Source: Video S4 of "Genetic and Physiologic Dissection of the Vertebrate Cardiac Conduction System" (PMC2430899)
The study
The authors study how the heart's electrical conduction system develops in living zebrafish. They map calcium activity in the heart with a transgenic fluorescent indicator, and run a chemical (ENU) mutagenesis screen in which live embryos are inspected for altered heart rate or altered coordination of atrial and ventricular contraction.

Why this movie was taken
It shows the heart of one mutant line recovered in that screen, hobgoblin (hob, allele s634), in a live embryo at 48 hours postfertilization, a stage when the heart has an atrium and a ventricle separated by an atrioventricular canal. It is plain brightfield: no fluorescent marker is shown, and contrast comes from the tissue itself and its natural pigment. Single panel, apparently a lateral view with anterior to the left, as in the paper's matching still images. No wild-type embryo is shown alongside. There are 277 frames; the frame interval, playback speed and scale are not stated, and no clock or label is printed.

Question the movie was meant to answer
How do the atrium and the ventricle beat in this mutant, each on its own and relative to one another?

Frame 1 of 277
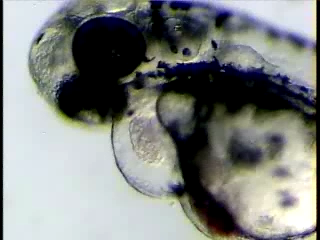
This is the two-chambered heart of a 48-hour zebrafish embryo, lying between the head and the yolk. Blood enters the thin-walled atrium from veins crossing the yolk, passes the atrioventricular canal, and is pumped by the ventricle toward the gill arches. In a normal heart at this stage, pacemaker cells near the venous inflow start each beat. Calcium and voltage waves cross the atrium, slow at the canal, then activate the ventricle, so each atrial squeeze fills the ventricle before it contracts. The *hobgoblin* mutation may disturb rate, conduction or contraction. Following both chambers through successive beats should show whether each one contracts, and whether every atrial beat is followed by a ventricular one.

Here the myocardium is caught at one unknown phase. The clearest part of the heart is an elongated, granular body inside the pericardial sac, its texture probably from the chamber wall and the blood cells inside; I can't yet assign its parts to atrium or ventricle. Clear fluid surrounds it and the sac bulges, which suggests pericardial edema, a common result of poor pumping, though there is no wild type for comparison. The reddish patch on the ventral yolk is probably blood slowed or pooled upstream of the heart. Rhythm can't be judged from one frame.

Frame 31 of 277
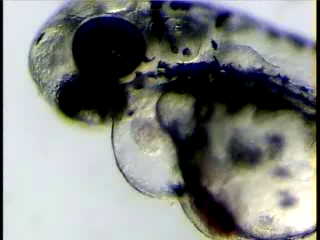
The myocardium is contractile. From about frame 26 the granular chamber shortens, its free ventral tip drawing up toward the outflow region and leaving clear pericardial fluid in its place by frame 31. Its position at the front of the sac suggests that it is the ventricle, now in systole. The atrium would then lie behind it, against the yolk, though I can't trace a separate atrial wall or the canal.

Before this, blood shifts twice through a heart that stays long. A reddish blush is dense near frames 7 to 8, draws away from the yolk around frame 10, gathers again by frames 16 to 21 and thins by frame 24. Each time the blush clears from the yolk side, near frames 10 and 23, the strip of yolk just behind the heart darkens, as if blood were held up in the inflow. These are probably two atrial squeezes 13 frames apart. The first is followed by no ventricular contraction, the second by one about three frames later, so atrioventricular conduction may already be dropping beats. The blood on the ventral yolk persists, consistent with slow venous return.

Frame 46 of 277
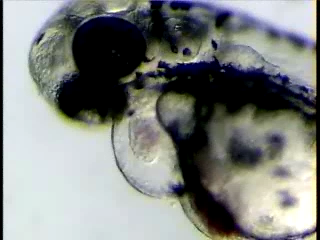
The atrium probably squeezes while the ventricle is still contracted, and the ventricle then relaxes slowly. Around frame 36 the blush pales and the region between heart and yolk clears briefly, while the inflow strip on the yolk darkens. The ventral tip is still drawn up, so this impulse arrives too early for a new ventricular beat and its blood has little room to move forward. By frame 39 the blush has returned, probably as the atrium refills, and it stays dense to frame 46.

The ventricle's granular front wall spreads back into an oval and its tip descends between about frames 39 and 46, though not to the full length seen before the beat. Underneath, the myocytes are presumably clearing calcium from their cytoplasm, which releases the myofilaments and lets incoming blood stretch the wall.

Probable atrial squeezes have now come near frames 10, 23 and 36, about 13 frames apart, with one ventricular beat among them. The atrium therefore seems to run faster than the ventricle, although I infer it from blood movement because its wall is hidden.

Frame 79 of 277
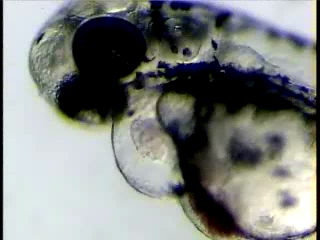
The atrium probably beats three times in this interval, and the ventricle answers only the last. Near frame 48 the blush draws away from the yolk and breaks up by frame 51, while the relaxed ventricle lengthens and fills out, as expected if a squeeze pushes blood into slack myocardium. Blood returns, then near frame 62 it again draws off the yolk side and condenses in mid-heart, and the ventricle stays long. Blood gathers once more and is densest around frames 68 to 73. A third squeeze comes near frame 75. Each time the inflow strip on the yolk darkens, so forward emptying and venous hold-up go together.

After the third squeeze, at about frame 78, the ventricle's ventral front wall draws in toward the yolk and the heart swings that way. The tip has started to rise by frame 79, which is probably the onset of systole, about three frames behind the atrium.

With squeezes at 36, 48 and 62 unanswered and that at 75 apparently answered, the ventricle seems to respond to one impulse in four. The impulses at 48 and 62 found it relaxed, so they probably failed at or beyond the canal.

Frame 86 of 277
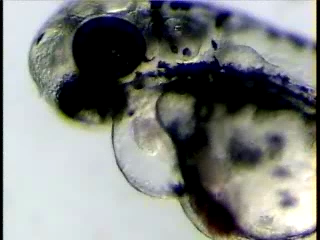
The ventricle contracts, so the inward movement of its front wall near frame 78 was the start of systole. Its ventral tip draws up toward the outflow region, mostly by frame 82 to 83. The chamber then stays short and compact through frame 86, with its front wall pulled slightly farther in. Calcium released in the myocytes is presumably holding the myofilaments in contraction. The blush becomes confined mainly to the dorsal part near the outflow, consistent with ejection, though an overlapping atrium could contribute.

The previous ventricular contraction began about frame 26, so the two beats are about 52 frames apart. Between them came probable atrial squeezes near frames 36, 48, 62 and 75, and only the last was followed by systole. Both ventricular onsets lag an atrial squeeze by the same three frames, which fits conduction of one impulse in four, or 4:1 atrioventricular block. One complete cycle cannot exclude a slow, independent ventricular rhythm.

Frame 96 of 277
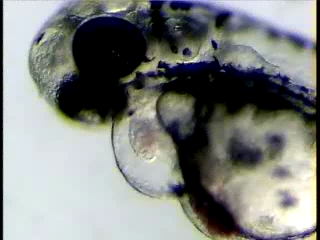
The atrium probably beats against a ventricle still in systole. Around frames 87 to 89 the blush is faint and the yolk-side region clears, while the inflow strip on the yolk darkens more than at the squeezes of the previous cycle. With the ventricle clenched, blood probably cannot pass forward and backs up into the veins instead, although movement of the yolk could add to the darkening. The ventricle's dorsal front wall is drawn farthest in at the same moment.

The ventricle then passes into early relaxation. From about frame 91 its granular front wall spreads outward, and by frame 96 the chamber is a wider oval with its tip only slightly lower. Presumably the myocytes are clearing calcium and releasing their myofilaments, so the wall recoils before filling stretches the chamber. The blush reappears by frame 91 and deepens to frame 96 as the yolk strip lightens, consistent with the relaxing atrium drawing that blood in.

The same order followed the beat at frame 26, with a squeeze about 10 frames after onset. The atrial rhythm seems to continue at 13 frames regardless of ventricular state.

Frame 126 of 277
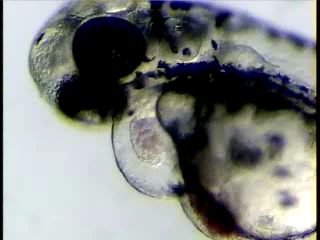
The atrium probably squeezes at about frames 100 and 113, and the ventricle answers neither. At the first, a clear gap opens beside the yolk and the dense blush is pushed into the ventral heart by frames 100 to 103. The ventricle lengthens and its tip descends, so atrial blood probably helps to refill it. By frame 106 the blush is pale and scattered through a slack, full chamber whose ventral end swings toward the yolk.

Blood returns from about frame 108 and then draws off the yolk side again near frame 113, condensing in mid-heart. This second squeeze finds the ventricle long and relaxed, yet the tip does not draw up. The atrium refills densely by frames 118 to 122. Near frames 125 to 126 the yolk side clears once more and the blush breaks into bands, a third squeeze.

Squeezes thus recur every 12 to 13 frames, and those at 88, 100 and 113 brought no new ventricular beat. This repeats the three misses after the beat at frame 26. If 4:1 block holds, the squeeze now under way should be answered within a few frames.

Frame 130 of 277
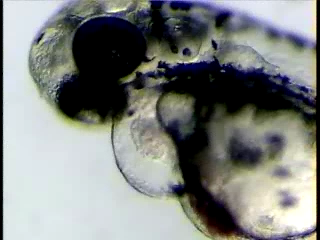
The ventricle enters systole, about three frames after the atrial squeeze near frame 126. It is still long and broad through frame 128, while the blush spreads patchily toward its ventral end, as if a last portion of blood were being pushed in. By frame 129 its ventral front wall draws inward and the heart swings toward the yolk, and by frame 130 the narrowing has deepened and the tip has begun to rise, while the blush pales. The dorsal front wall near the outflow has barely moved. Shortening therefore appears earlier in the ventral part, perhaps following the activation wave toward the outflow, although tilting of the heart could look similar.

This onset comes about 51 frames after the one at frame 78, and with the same short lag behind an atrial squeeze. A third ventricular beat locked to every fourth squeeze favours conducted beats, with three of four impulses blocked, over a ventricle running independently. The atrial wall is still not traceable, so 4:1 block remains an inference.

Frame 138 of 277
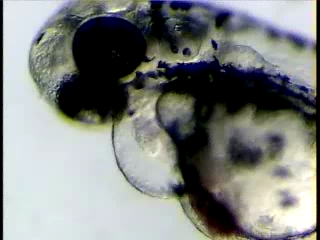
The ventricle completes its contraction and stays clenched, emptying toward the outflow, and near the end of this interval the atrium probably squeezes against it. Most of the tip's retraction is done by about frame 131 to 133, after which the tip barely moves. The blush withdraws from the pale ventral part, remains in the dorsal half through about frames 135 to 137, and is faint and greyish by frame 138. The dorsal front wall, nearly still at frame 130, is by then drawn inward. This late movement modestly supports shortening that starts ventrally and ends near the outflow, though tilting could contribute.

At frame 138 the yolk side of the heart clears and the inflow strip on the yolk becomes its darkest so far. That fits atrial blood forced back into the veins because the contracted ventricle offers it no room, as at frame 88. The late paling of the heart is therefore probably atrial emptying as well as ventricular ejection.

The impulse at frame 138, 12 frames after the conducted one, reaches myocytes that still hold calcium-activated tension, so refractory muscle could explain this missed beat.

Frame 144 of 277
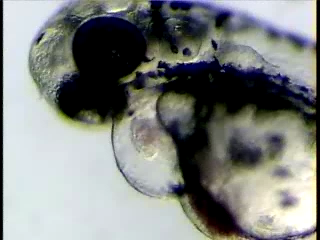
The ventricle leaves systole and begins to relax, while the atrium probably refills after its squeeze near frame 138. The ventricle is still compact and pale through frame 140. At frame 141 a blush appears on the side nearest the yolk, before the granular front wall has clearly moved. That wall then bows outward, mostly by frames 143 to 144, and the blush deepens, while the tip stays high. Presumably the myocytes are pumping calcium back into their stores, so tension falls and the wall recoils before filling lengthens the chamber.

The inflow strip on the yolk lightens over the same frames, as if blood held back during the atrial squeeze were now drawn into the atrium. Blood arriving on the inflow side slightly ahead of wall recoil fits this, although early ventricular filling could look the same.

The blush returns about 12 frames after systole begins, as it did at frame 91, so contraction and recovery are keeping a steady time course. If three of every four impulses are blocked, the next squeeze, expected near frame 151, should find the ventricle relaxed and again go unanswered.

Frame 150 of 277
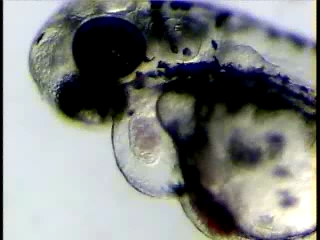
The ventricle lengthens as it relaxes, and the next atrial squeeze probably begins before it has finished. Its granular front wall moves a little farther out, and its ventral tip descends in small steps, mostly from about frame 146 to 150. Lengthening is slower than the shortening at frames 129 to 131, as expected if tension falls only as fast as the myocytes clear calcium and low pressure does the stretching.

The blush is strong and reaches the yolk through about frame 147. By frames 149 to 150 a clear gap opens beside the yolk and the blush condenses toward mid-heart, while the inflow strip on the yolk darkens slightly. Atrial contraction is therefore probably adding to the late part of ventricular filling, on top of wall recoil. The ventral tip remains pale, so little blood has reached it yet.

This squeeze comes about 21 to 23 frames after systole began, as it did near frame 100 in the previous cycle. The ventricle is lengthening rather than contracting, so whether it will answer depends on the impulse crossing the canal and finding excitable myocytes.

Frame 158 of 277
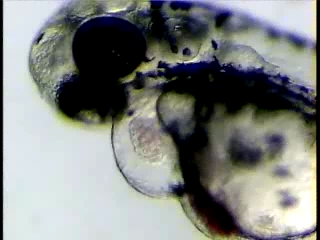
The atrium has probably beaten again, and the ventricle has taken the blood without contracting. The squeeze peaks near frame 152, with a clear gap between heart and yolk, and by frame 153 the dense blush breaks up and pales. Blood then appears as streaks reaching the previously pale ventral end, as expected if an atrial squeeze fills a slack ventricle. By frames 157 to 158 a faint blush spreads back on the dorsal side nearest the yolk and the inflow strip lightens, probably the atrium refilling. The strip darkened less here than at frame 138, which fits blood moving forward easily into a relaxed, partly empty ventricle.

The ventricle's ventral end swings toward the yolk, carrying its front wall inward. That resembles early systole, but the chamber keeps its length and the tip does not draw up, whereas in the last beat it retracted within a few frames. Filling or tugging by the atrium is more likely.

This is the second unanswered squeeze since the ventricular beat at frame 129, after the one at 138 during systole. Unlike that one, it found the ventricle mechanically relaxed, so the impulse probably failed at or beyond the canal.

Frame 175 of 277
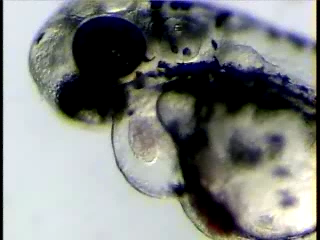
The atrium probably beats again near frame 165, and the ventricle, still in diastole, does not respond. The ventral end, broad and swung toward the yolk at frames 158 to 161, becomes a narrow, rounded tip slightly farther forward from about frame 163, with little change in length. At frames 163 to 166 a clear gap opens beside the yolk, the blush condenses in mid-heart and the inflow strip on the yolk darkens. The ventricle is already full, so this squeeze moves little blood into it and its ventral end stays pale.

Blood then spreads back dorsally and toward the yolk, and is dense by frames 170 to 174, consistent with atrial refilling. By frame 175 the blush is turning granular and drawing away from the yolk, the start of another squeeze.

This is the third squeeze since the beat at frame 129 to bring no ventricular contraction. It came about 36 frames after that beat began and long after relaxation, so lingering contraction cannot explain the failure. Either the canal failed to conduct or the ventricle was not excitable for another reason. If the pattern holds, the squeeze now starting should be answered.

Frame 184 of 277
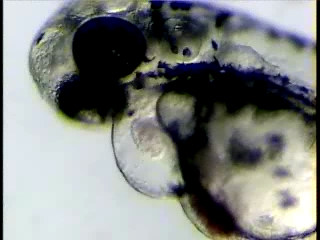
The ventricle contracts on schedule, its fourth beat in the movie. Through frames 177 to 179 it is still long and becomes broad ventrally, while the blush contracts into a band in the middle of the heart and the ventral end fills with granular texture. The yolk side is clear and the inflow strip is darkest near frame 178, so this is probably the atrial squeeze topping up a slack ventricle. From frame 181 the ventral front wall draws inward and the tip rises, reaching most of its retraction so far by frame 183 to 184; the dorsal front wall moves much less. That repeats the ventral-first shortening seen at frames 129 to 130, presumably as calcium rises in the myocytes along the activation path, though tilting could still mimic it.

Onset at frame 181 is 52 frames after the last and again three frames after an atrial squeeze, the fourth since that beat. The preceding squeezes near frames 138, 152 and 165 were unanswered. A fixed lag over this many cycles makes a drifting, independent ventricle unlikely and further favours 4:1 atrioventricular block, although the atrial wall remains untraced.

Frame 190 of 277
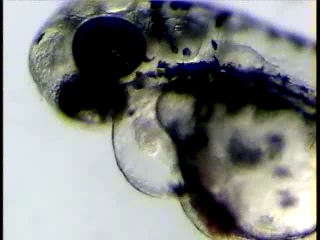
The ventricle finishes ejecting and stays contracted while the atrium probably starts its next squeeze. From frame 184 the tip still rises a little and is fully retracted by about frame 188. The blush thins progressively, most clearly from frame 187, leaving the ventral end pale and the middle greyish by frame 190. The front wall nearer the outflow also draws inward. This late dorsal narrowing after ventral shortening repeats the order seen near frame 138, supporting contraction that ends at the outflow and drives blood toward the gill arches. A small dark patch remains near the outflow, but it could be residual blood or overlying pigment.

At frame 190 the yolk side of the heart clears and the inflow strip on the yolk is strongly darkened. The atrium is therefore probably squeezing against a closed-down ventricle again, sending blood back toward the veins as at frame 138. Some of the late paling must then be atrial emptying.

The ventricle reaches this compact, pale state about 10 frames after systole begins, as in earlier beats, so its slow rhythm does not reflect a weakening contraction. The atrial impulse arriving during that plateau evokes nothing further.

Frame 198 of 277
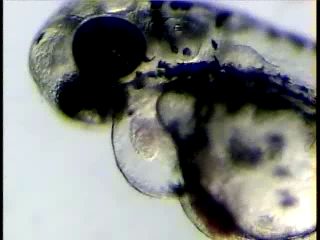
The atrium relaxes and refills after a squeeze near frame 191, and the ventricle leaves its fourth systole. The ventricular front wall is still drawn in at frame 191, with the inflow strip on the yolk dark and only a small blush mid-heart. The blush then broadens toward the yolk by frame 193 as the strip lightens, which fits the atrium drawing in blood held back during its squeeze. The ventricular wall bows outward, mostly between frames 193 and 194, and afterward only creeps. Blood again arrives slightly ahead of the wall's recoil, as at frames 141 to 144, although early ventricular filling remains possible.

The blush deepens through frame 198 while the ventral end rounds out and widens, with its tip only slightly lower. Presumably the myocytes are clearing calcium, so the wall springs back quickly before low-pressure filling can lengthen the chamber.

Relaxation starts about 12 to 14 frames after systole began, as in earlier beats, so the ventricle's mechanical cycle remains steady. The squeeze at frame 191 fell just before it and was the first unanswered one of this cycle.

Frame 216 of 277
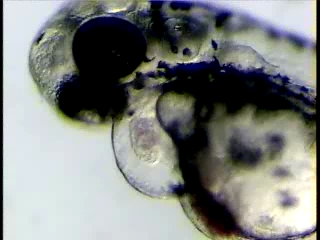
The atrium probably beats twice more, and the relaxed ventricle answers neither squeeze. From frames 200 to 204 a clear gap opens beside the yolk, the broad blush condenses into mid-heart and the ventral tip descends. By frame 207 the blush has paled into streaks reaching the ventral end, and the chamber is longer and fuller, as expected if an atrial squeeze pushes blood into slack myocardium. The ventral end then swings toward the yolk without the tip drawing up, repeating the passive swing of frames 158 to 161, while blood returns dorsally as the atrium refills.

From about frame 214 the ventral end narrows and lies farther forward, and by frame 216 the gap beside the yolk has reopened, the blush is condensed in mid-heart and the inflow strip on the yolk has darkened. This is the second squeeze. The ventricle is already full, so its pale ventral end gains little blood.

With the squeeze near frame 191 during systole, these make three unanswered impulses since the beat at 181, matching the previous cycles. That further supports 4:1 block, with failure at or beyond the canal. The next squeeze, near frame 230, should conduct.

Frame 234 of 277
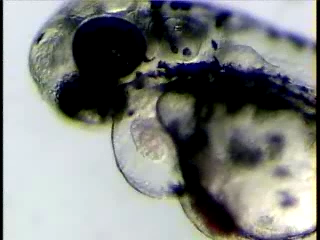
The ventricle begins its fifth contraction, three frames behind an atrial squeeze and on schedule. After the squeeze near frame 216 it stays slack through frame 225 while blood gathers densely mid-heart and toward the yolk, probably in an overlapping, refilling atrium, leaving the ventral end pale. By frame 228 the blush draws off the yolk side and condenses into a band, and near frame 230 the inflow strip on the yolk darkens again. By frame 232 the blush breaks up and pales as the ventral end fills out with granular texture, consistent with the atrium topping up the ventricle. At frame 233 the heart swings toward the yolk, and by frame 234 the ventral front wall has drawn in and the tip has begun to rise, while the dorsal front wall has moved much less. Calcium is presumably rising in the ventricular myocytes.

This onset is 52 frames after the last, and it follows the fourth atrial squeeze since then; those near frames 191, 204 and 216 went unanswered. The steady three-frame lag and the one-in-four pattern favour 4:1 atrioventricular block over an independent ventricle, with atrial motion still inferred from blood.

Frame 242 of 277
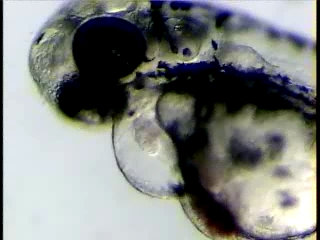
The ventricle completes its fifth contraction and holds it, ejecting toward the outflow. The ventral tip rises mostly between frames 234 and 238 and only slightly after that, while the front wall narrows and its dorsal part draws in last. Fast shortening followed by a plateau repeats the earlier beats, presumably as calcium keeps the myofilaments engaged. The ventral end becomes pale and compact, and the remaining blush contracts into the middle and dorsal heart, thinning by frame 242.

At frames 241 to 242 the reddish tint over the yolk just behind the heart strengthens sharply, as the yolk side of the heart begins to clear. That is probably the atrium squeezing against the contracted ventricle, so blood backs up in the inflow, as near frames 138 and 191. Its path is not visible, and movement of the yolk could add to the change.

Contraction strength and timing remain consistent, so the slow ventricular rate still points to infrequent activation. The atrium keeps its 13-frame rhythm through ventricular systole, which places the next squeeze near frame 256, when the ventricle should be relaxed.

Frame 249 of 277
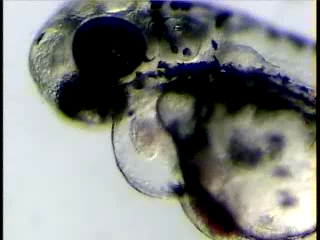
The atrium probably finishes its squeeze near frame 243 and refills, while the ventricle leaves its fifth systole. The ventricle is still compact through frame 244, although a small blush has already strengthened mid-heart. The granular front wall then bows outward, mostly from about frame 245 to 249, while the tip descends only slightly. Presumably the myocytes are returning calcium to their stores, so the wall recoils before low-pressure filling lengthens the chamber.

The blush deepens through frame 247 and reaches toward the yolk by frame 249, while the reddish tint over the yolk behind the heart, strongest at frames 242 to 243, weakens. This fits blood held back during the squeeze now moving into an overlapping, refilling atrium, although the route is hidden and some blood could be entering the ventricle.

Relaxation again starts roughly 12 to 14 frames after systole, so the ventricular cycle remains regular. The squeeze at frame 243 is the first unanswered one of this cycle and, as before, it fell during systole. The next, due near frame 256, will find the ventricle relaxed.

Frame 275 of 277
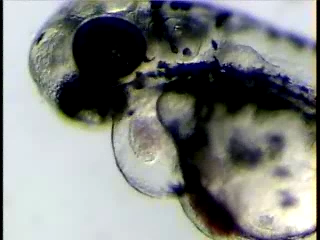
The atrium probably beats twice, near frames 256 and 268, and the ventricle fills without contracting. Blood is dense mid-heart at frame 253, and a clear gap opens beside the yolk by frame 255. By frame 258 the blush has paled into granular streaks through a longer, fuller ventricle whose ventral end swings toward the yolk, as expected when an atrial squeeze distends slack myocardium. The blush returns by frames 263 to 265 as the atrium refills. Around frames 266 to 269 it draws off the yolk side again, the inflow strip darkens and the ventral end narrows and moves forward, a second squeeze into an already full chamber. Blood regathers by frame 275, and the tip never draws up as in systole.

With the squeeze near frame 243, this makes three unanswered impulses since the beat at 233. Probable atrial beats have come every 13 frames throughout, and ventricular beats every 52, each three frames after every fourth squeeze. That is best explained by 4:1 atrioventricular block, with most impulses failing at or beyond the canal. Without electrical or calcium recordings the failure site is unproven, and the next answered squeeze, due near frame 281, falls beyond the movie's end.

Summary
In a normal embryonic heart, each impulse starts near the venous inflow, crosses the atrium, slows at the atrioventricular canal and then activates the ventricle. Here the ventricle contracts five times, with onsets near frames 26, 78, 129, 181 and 233, about 52 frames apart. Each time it shortens quickly, drawing its ventral tip toward the outflow, and holds for several frames. It begins to relax roughly 12–14 frames after onset, then lengthens more slowly, presumably as calcium is cleared and blood refills it.

The atrium, inferred from blood, runs four times as fast. About every 13 frames the blush draws away from the yolk side of the heart while the inflow strip on the yolk darkens, 21 times from frame 10 to frame 268. In each ventricular cycle one such squeeze comes during ventricular systole (near frames 36, 88, 138, 191, 243), a second fills the relaxing ventricle (48, 100, 152, 204, 256), a third finds it full (62, 113, 165, 216, 268), and the fourth is followed three frames later by contraction (23, 75, 126, 178, 230 are the answered ones). The squeeze near frame 10, before the first beat, was also unanswered. Blood remains on the ventral yolk throughout.

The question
The movie answers this well for rhythm, though atrial beating is inferred from blood movement because I could not trace the atrial wall. The ventricle is slow and regular, with similar contractions each time (compare frames 79–86, 129–138, 181–190 and 233–242). The atrium is regular at about four beats per ventricular beat, and all five ventricular onsets follow a squeeze by the same three frames. This is best explained by 4:1 atrioventricular block. In the paper's normal 48-hour heart (Video S2), each atrial calcium wave is followed by a ventricular one. An independent ventricle should drift against the atrium, and other work found that the zebrafish ventricle can pace itself by 4 days but not earlier [PMC4161048]. Where conduction fails, and absolute rates, cannot be determined.

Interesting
1. The three missed impulses may not fail for the same reason. The first arrives during ventricular contraction, when refractory muscle is expected, but the third arrives about 36 frames after onset, long after relaxation. In *breakdance* mutants, whose mutated potassium channel prolongs ventricular repolarization, every second atrial beat is typically dropped [PMC3925185], and quinidine can give 1:3 block in zebrafish [PMC4161048], so a very long refractory period remains possible; a failing canal would fit too. The relaxed state is fairly sure, the mechanism a guess. Voltage mapping with direct ventricular pacing, or slowing the atrium to see whether conduction improves, would separate them.

2. The inflow strip usually darkens most when the atrium squeezes during ventricular systole (clearest at frames 88, 138, 191 and 243) and least at the next squeeze (48, 100, 152, 204, 256). Blood probably backs into the veins when the contracted ventricle cannot accept it, and moves forward easily once it relaxes. Confidence is moderate, since yolk movement could contribute. Tracking blood cells in the inflow vein would test it, and would show whether such backflow, together with infrequent ejection, contributes to the bulging sac and the blood on the yolk.

3. The ventral ventricle shortens before the part near the outflow (frames 129–138, 181–190). If real, activation may spread toward the outflow, so propagation within the ventricle may be retained despite the block. Confidence is modest, since tilting could mimic it. Fast calcium imaging beside wild type would test this.

